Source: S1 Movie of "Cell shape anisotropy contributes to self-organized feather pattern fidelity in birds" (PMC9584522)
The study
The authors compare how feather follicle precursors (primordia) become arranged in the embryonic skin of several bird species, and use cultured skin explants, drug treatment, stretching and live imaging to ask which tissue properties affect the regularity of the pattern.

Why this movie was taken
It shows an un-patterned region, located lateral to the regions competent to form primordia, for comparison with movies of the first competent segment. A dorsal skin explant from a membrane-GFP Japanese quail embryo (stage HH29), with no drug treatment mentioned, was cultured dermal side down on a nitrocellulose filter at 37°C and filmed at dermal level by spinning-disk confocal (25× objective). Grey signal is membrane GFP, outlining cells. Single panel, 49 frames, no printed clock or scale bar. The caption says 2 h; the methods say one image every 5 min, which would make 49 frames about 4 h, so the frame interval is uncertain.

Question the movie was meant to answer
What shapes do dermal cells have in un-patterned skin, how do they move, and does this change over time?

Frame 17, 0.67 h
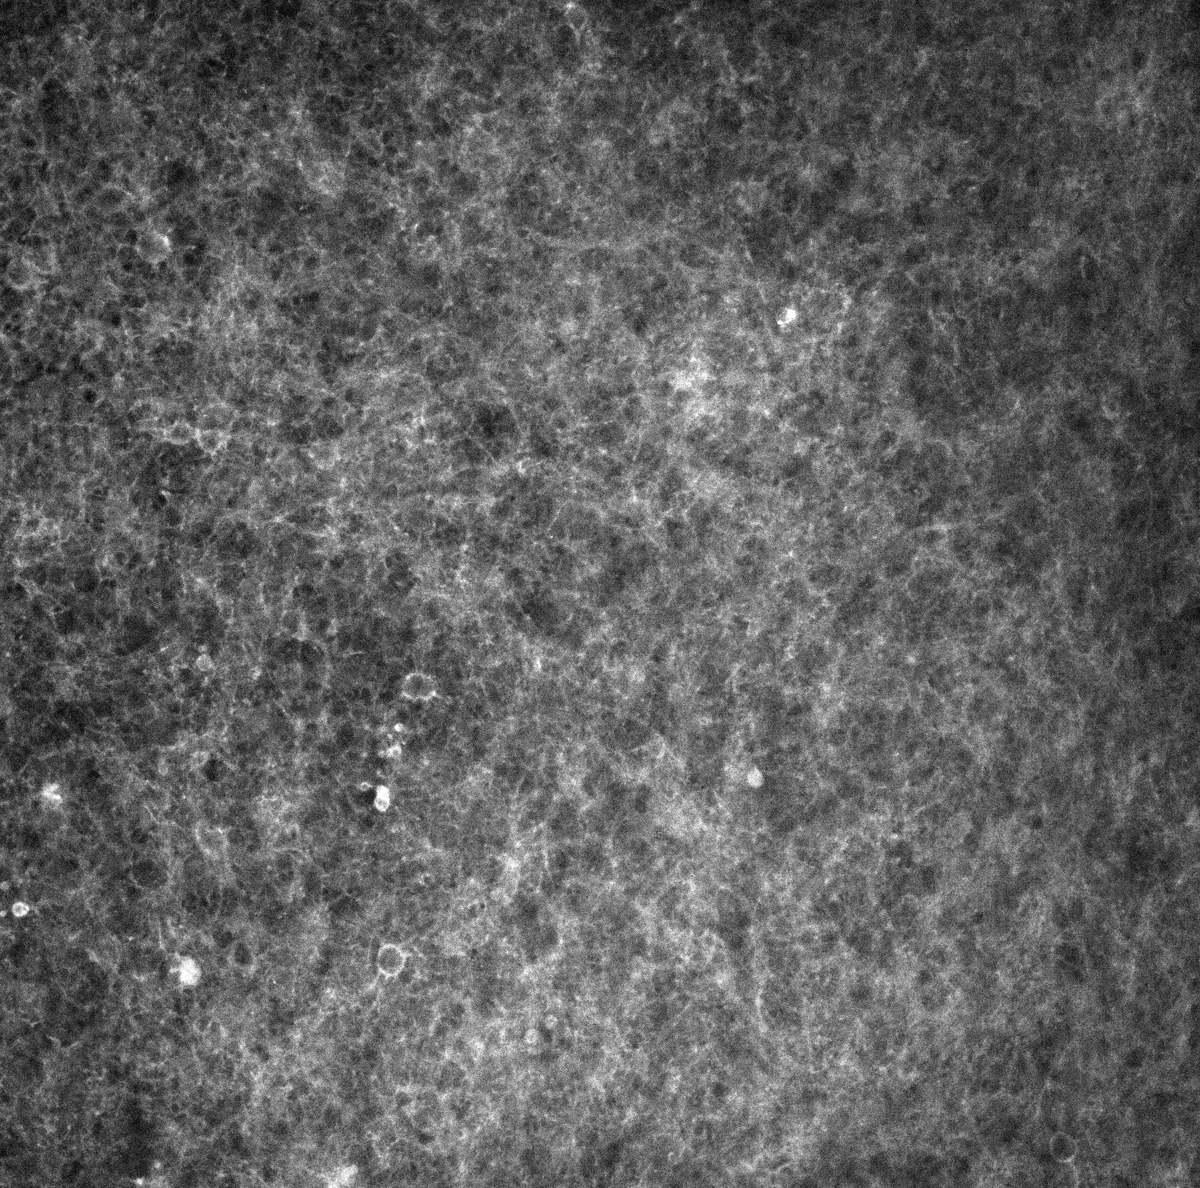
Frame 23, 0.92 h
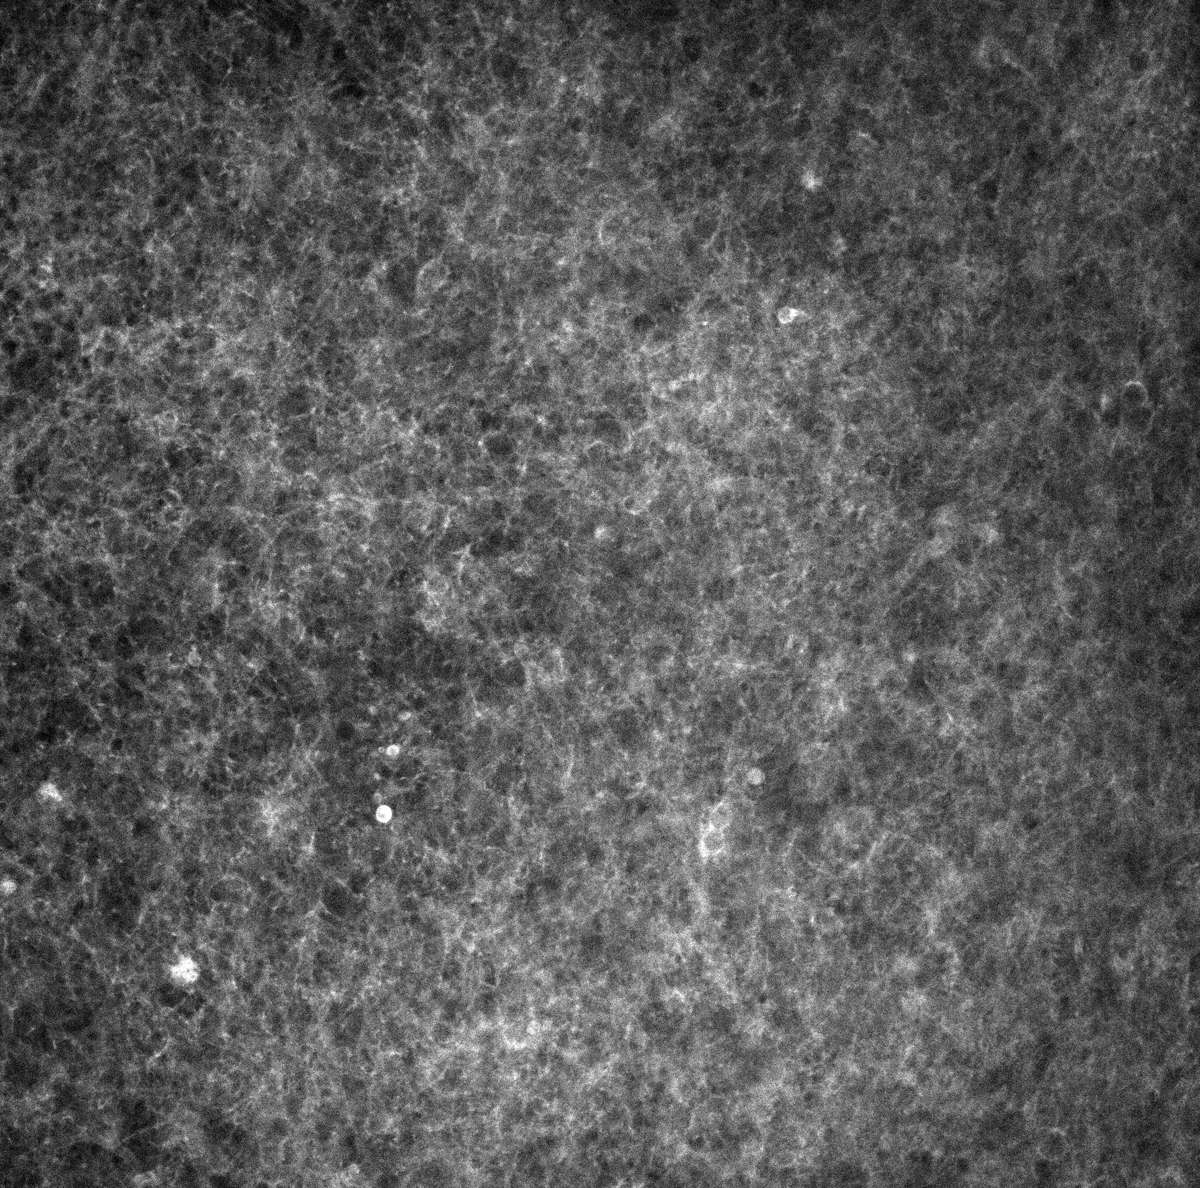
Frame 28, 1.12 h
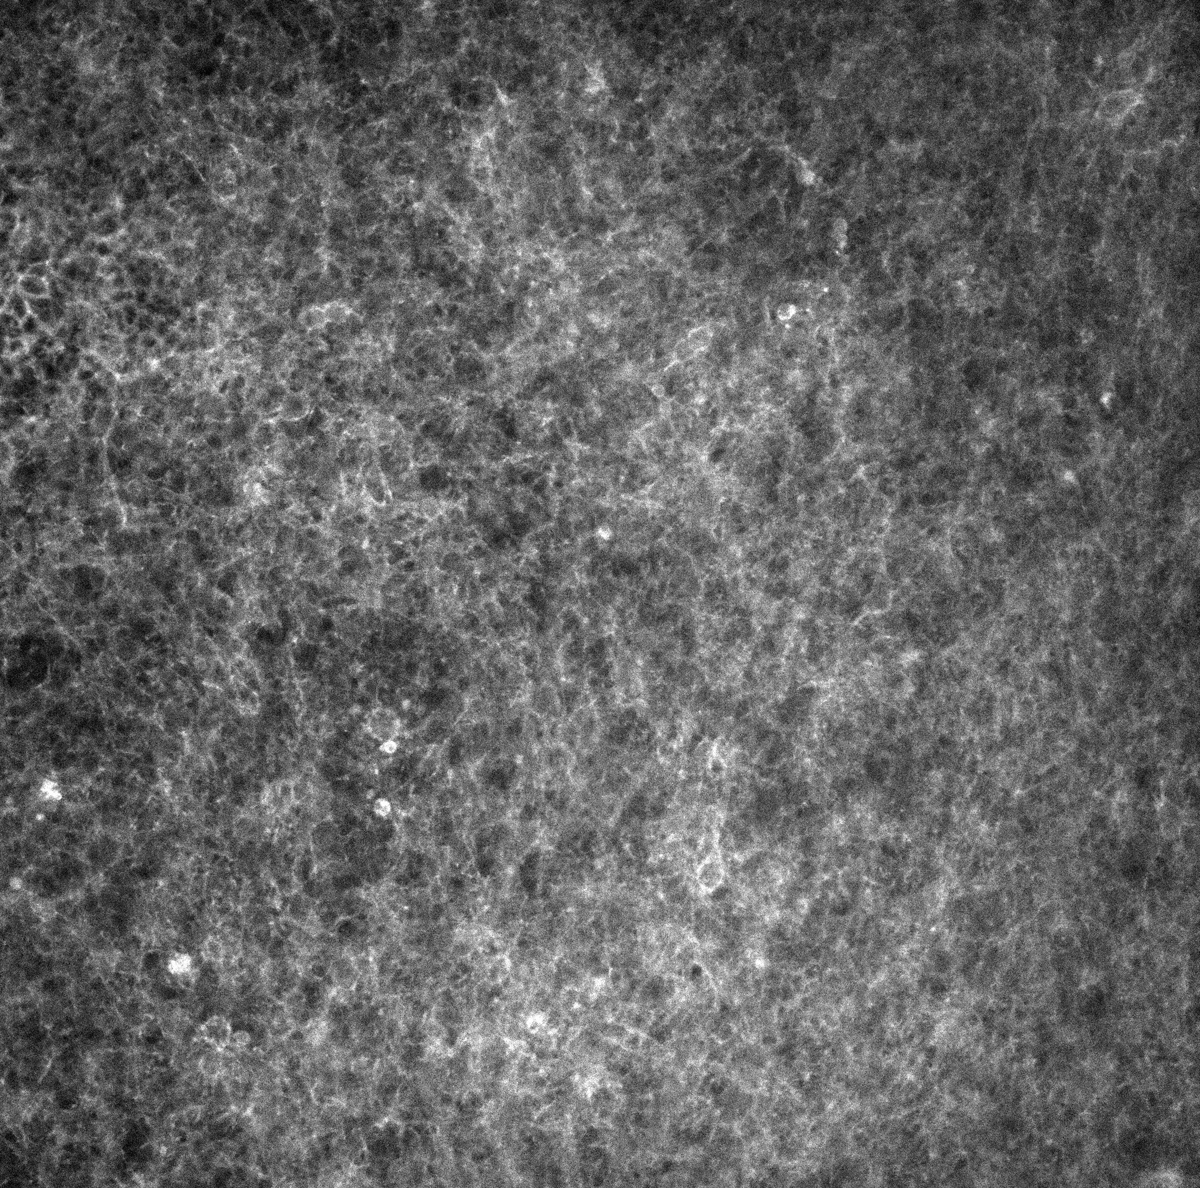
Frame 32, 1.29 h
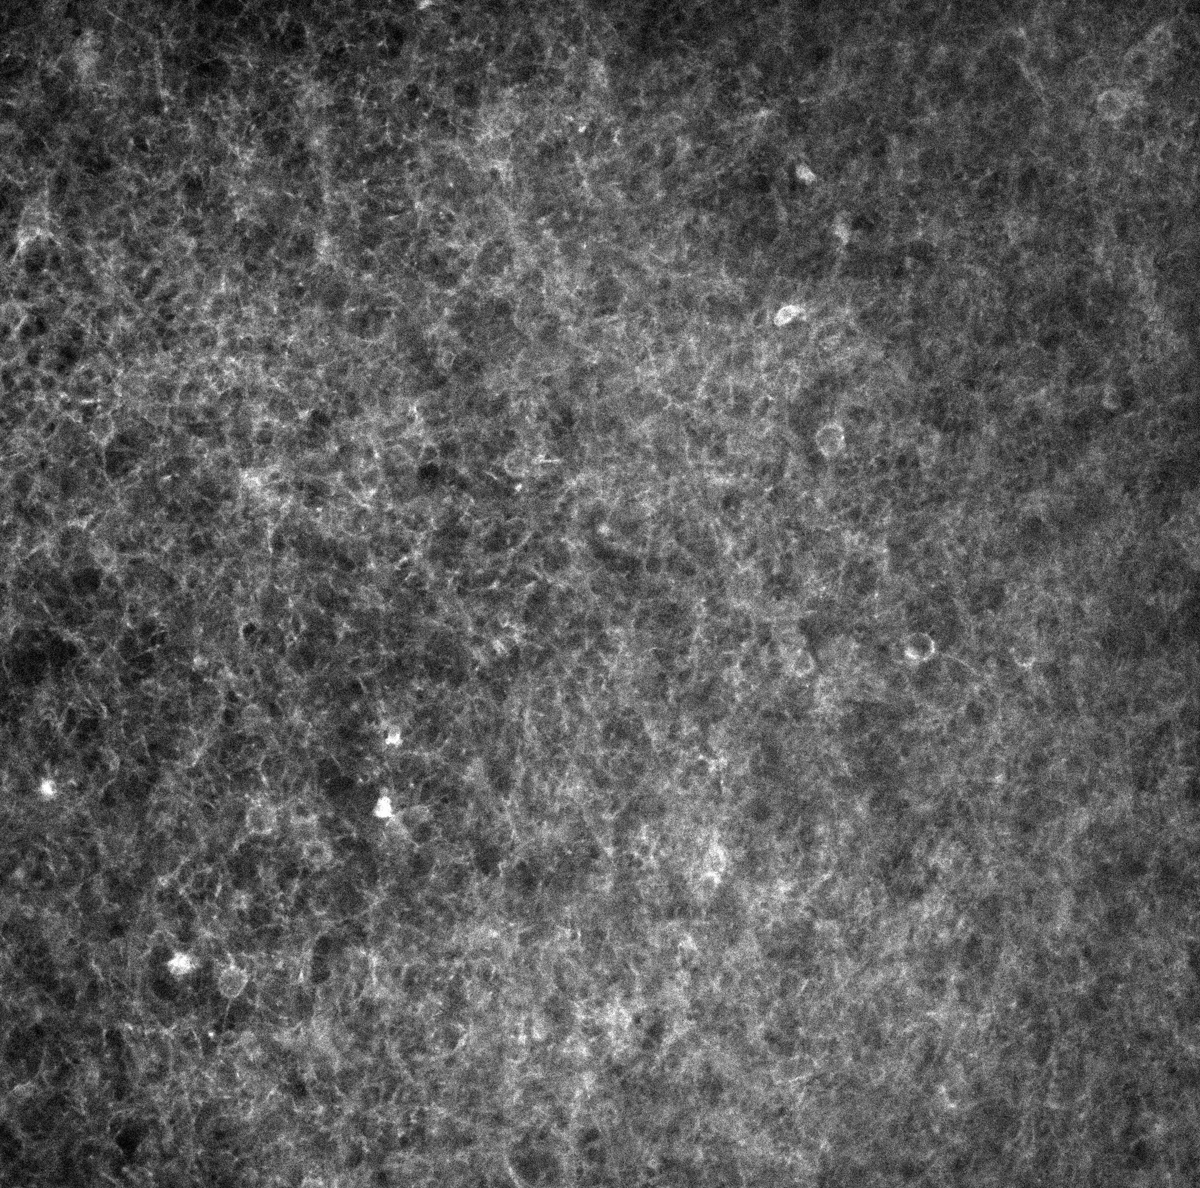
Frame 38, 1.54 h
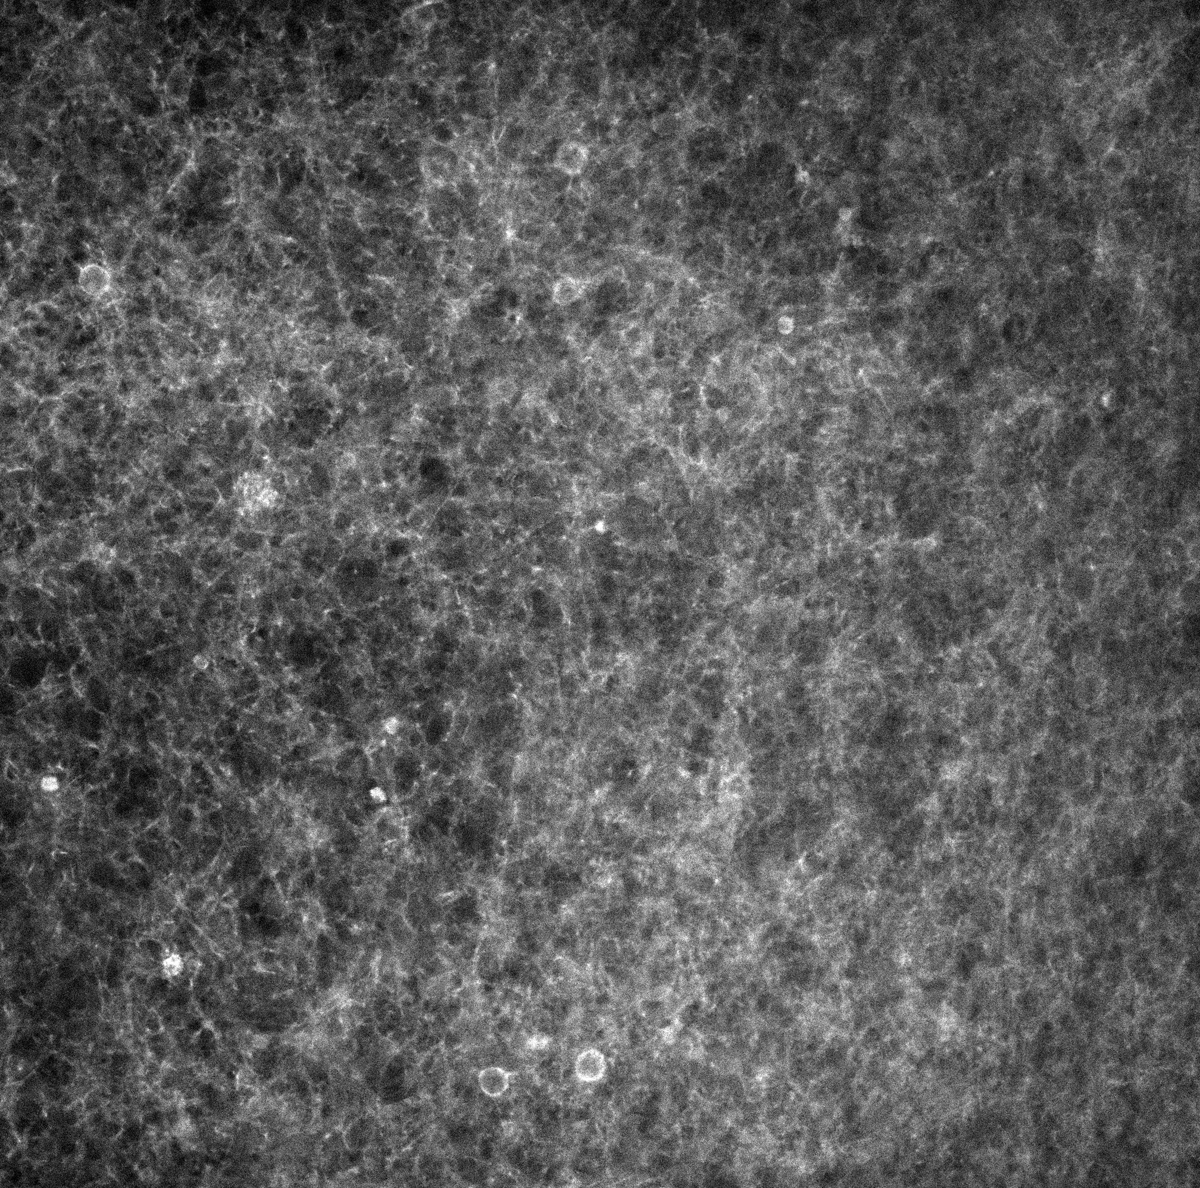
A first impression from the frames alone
Tissue layers move toward each other, yet the strip between them opens instead of compacting. Seen: the upper-left tissue slides steadily toward the lower left (about two and a half rounded-cell diameters in the notes, faster late). The long-lived compact bodies in the lower-left dermis creep slightly the opposite way. If both lay in one plane, the tissue between them should become denser. Instead the upper band becomes brighter and finer, and the strip below becomes darker with larger gaps. Inference: tissue may be leaving the plane (shallow buckling, a fold, or one layer riding over another), or the upper tissue may pack densely while the strip is depleted. Established: explants can contract once freed from body tension, and the study concerns tissue mechanics, so mechanical instability in un-patterned skin would be relevant. A tilted layer drifting through focus is the main dull explanation.

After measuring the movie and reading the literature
Skin patch slides; the strip contradiction mostly fails
In one film of cultured quail skin, a honeycomb patch at the edge of the view really slides about two rounded-cell widths, but the tissue squeezed in front of it gets brighter rather than opening, and the darkening below spreads over most of the lower left instead of being special to the strip.

First, what could not be tested. There is no z-stack, layer label or second film of un-patterned skin, so the cause, and which layer moves, remain inferred from one movie.

What is seen is a honeycomb patch at the upper left that really slides. It moves down in 45 of 48 steps, 57 px in all, about two rounded-cell diameters, and added test shifts were recovered exactly. Among small patches, 134 of 186 go down, against 72 of 175 in the strip and 76 of 184 in mid-field; 44 of the 186 go up by more than a pixel. The whole frame does not drift.

A slanted layer crossing focus should appear to move one way and then back. Using mid-field brightness as a stand-in for focus, the patch moves down in 22 of 24 rising steps and 23 of 24 falling ones. Real motion is the better account.

The paradox mostly fails. Over frames 12-49 the tissue at y 320-500 converges by 30% (21-39), and most of that zone brightens. The strip below converges by only 6% (0.2-12), and further down there is none. The strip does darken and its holes grow, which is a small mismatch, but so does the rest of the lower left: 34 of 45 windows there darken and its holes also grow. Brightness is a poor measure of crowding anyway: it follows convergence weakly here (rho -0.15) and inconsistently in the other two movies. The first reader joined a moving patch and a fading region.

I favour a coherent surface sheet, probably epidermis, sliding past quieter dermis, with a separate depth or focus change in the lower left (60%). The patch is slower when dim, even with the time trend removed (p 0.043), and its honeycomb resembles one entering the edge of S2. Against this, speed does not follow the honeycomb score at all, nor clearly mid-field brightness. Simple in-plane compaction (25%) is a serious rival, and buckling is not excluded.

The paper reports random motion at 4.5 um/h and explants shrinking by 10%, with one averaged speed curve. Its stills seem to leave out the sliding edge, by eye. The nearest known work, Ho and colleagues, found coordinated movement of surface layers over randomly moving mesenchyme in chicken explants. What is left is one quail example with a local front: a modest new case of a known kind. A z-stack film with an epidermal marker would decide it.

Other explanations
(a) One tissue layer simply compacting in plane at y 320-500, with the dark area a separate change: 25%. For: -30% convergence (21-39%) sits where brightness rises 1.2-1.4x; no sign of the honeycomb alone setting speed. Against: brightness follows divergence only weakly in this movie (rho -0.15, 289 overlapping windows; -0.12 without the front) and not consistently in S2 and S3 (r -0.23 to 0.03), and 28 of 60 darkening windows are convergent; so brightness is a poor density measure.
(b) Pure focal sweep through a tilted layer, with no real motion: 5%. Against: direction did not reverse with mid-field brightness (22 of 24 and 23 of 24); mid-field brightness is only a proxy for focus, not a measured height. As an account of the darkening alone it is likely, but untested.
(c) Buckling, a fold, or real loss of tissue from the plane: 7%. For: the strip converges by about 6% while darkening; source explants shrink. Against: that convergence barely differs from zero, the darkening is far wider than the strip; no height data.
(d) A nascent primordium out of row: 3%. For: bright patch with vertical inflow. Against: weak sideways inflow; cut off by the field edge.

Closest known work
Nearest: PMC6383868 (Ho et al. 2019; opened, checks, passages). In chicken skin explants superficial epithelial layers undergo coordinated movement while deeper mesenchyme moves randomly, with very little vertical movement; early generalised flow runs toward the midline. Same: coherent sheet in cultured embryonic skin. Differs, and all that is left as new: one quail explant, lateral to the competent region, with a localised front of convergence; layer identity unproven. PMC13226717 (Harn et al. 2026, EMBO J; opened, checks, passages): horizontal then vertical dermal flows and epithelial folding, but in buds and follicles. PMC9584522 (source; opened): mean speeds and explant retraction. PMC6448946 and PMC6791559 appeared in searches, not opened.

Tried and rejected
Whole-frame drift: none. Focus-driven apparent motion: direction does not reverse with the focus proxy (22 of 24 and 23 of 24). Honeycomb score as predictor of patch speed: no relation (rho -0.02), which counts against the two-layer reading. Brightness as a density readout: weak here (rho -0.15) and inconsistent in S2 and S3. Strip wholly free of compression: rejected, there is about 6% convergence. Frame interval from S21B: the t+2h panel resembles frames 48-49, but t+1h could not be matched; my mean single-step speed, 0.98 px/frame with noise, does not settle it.

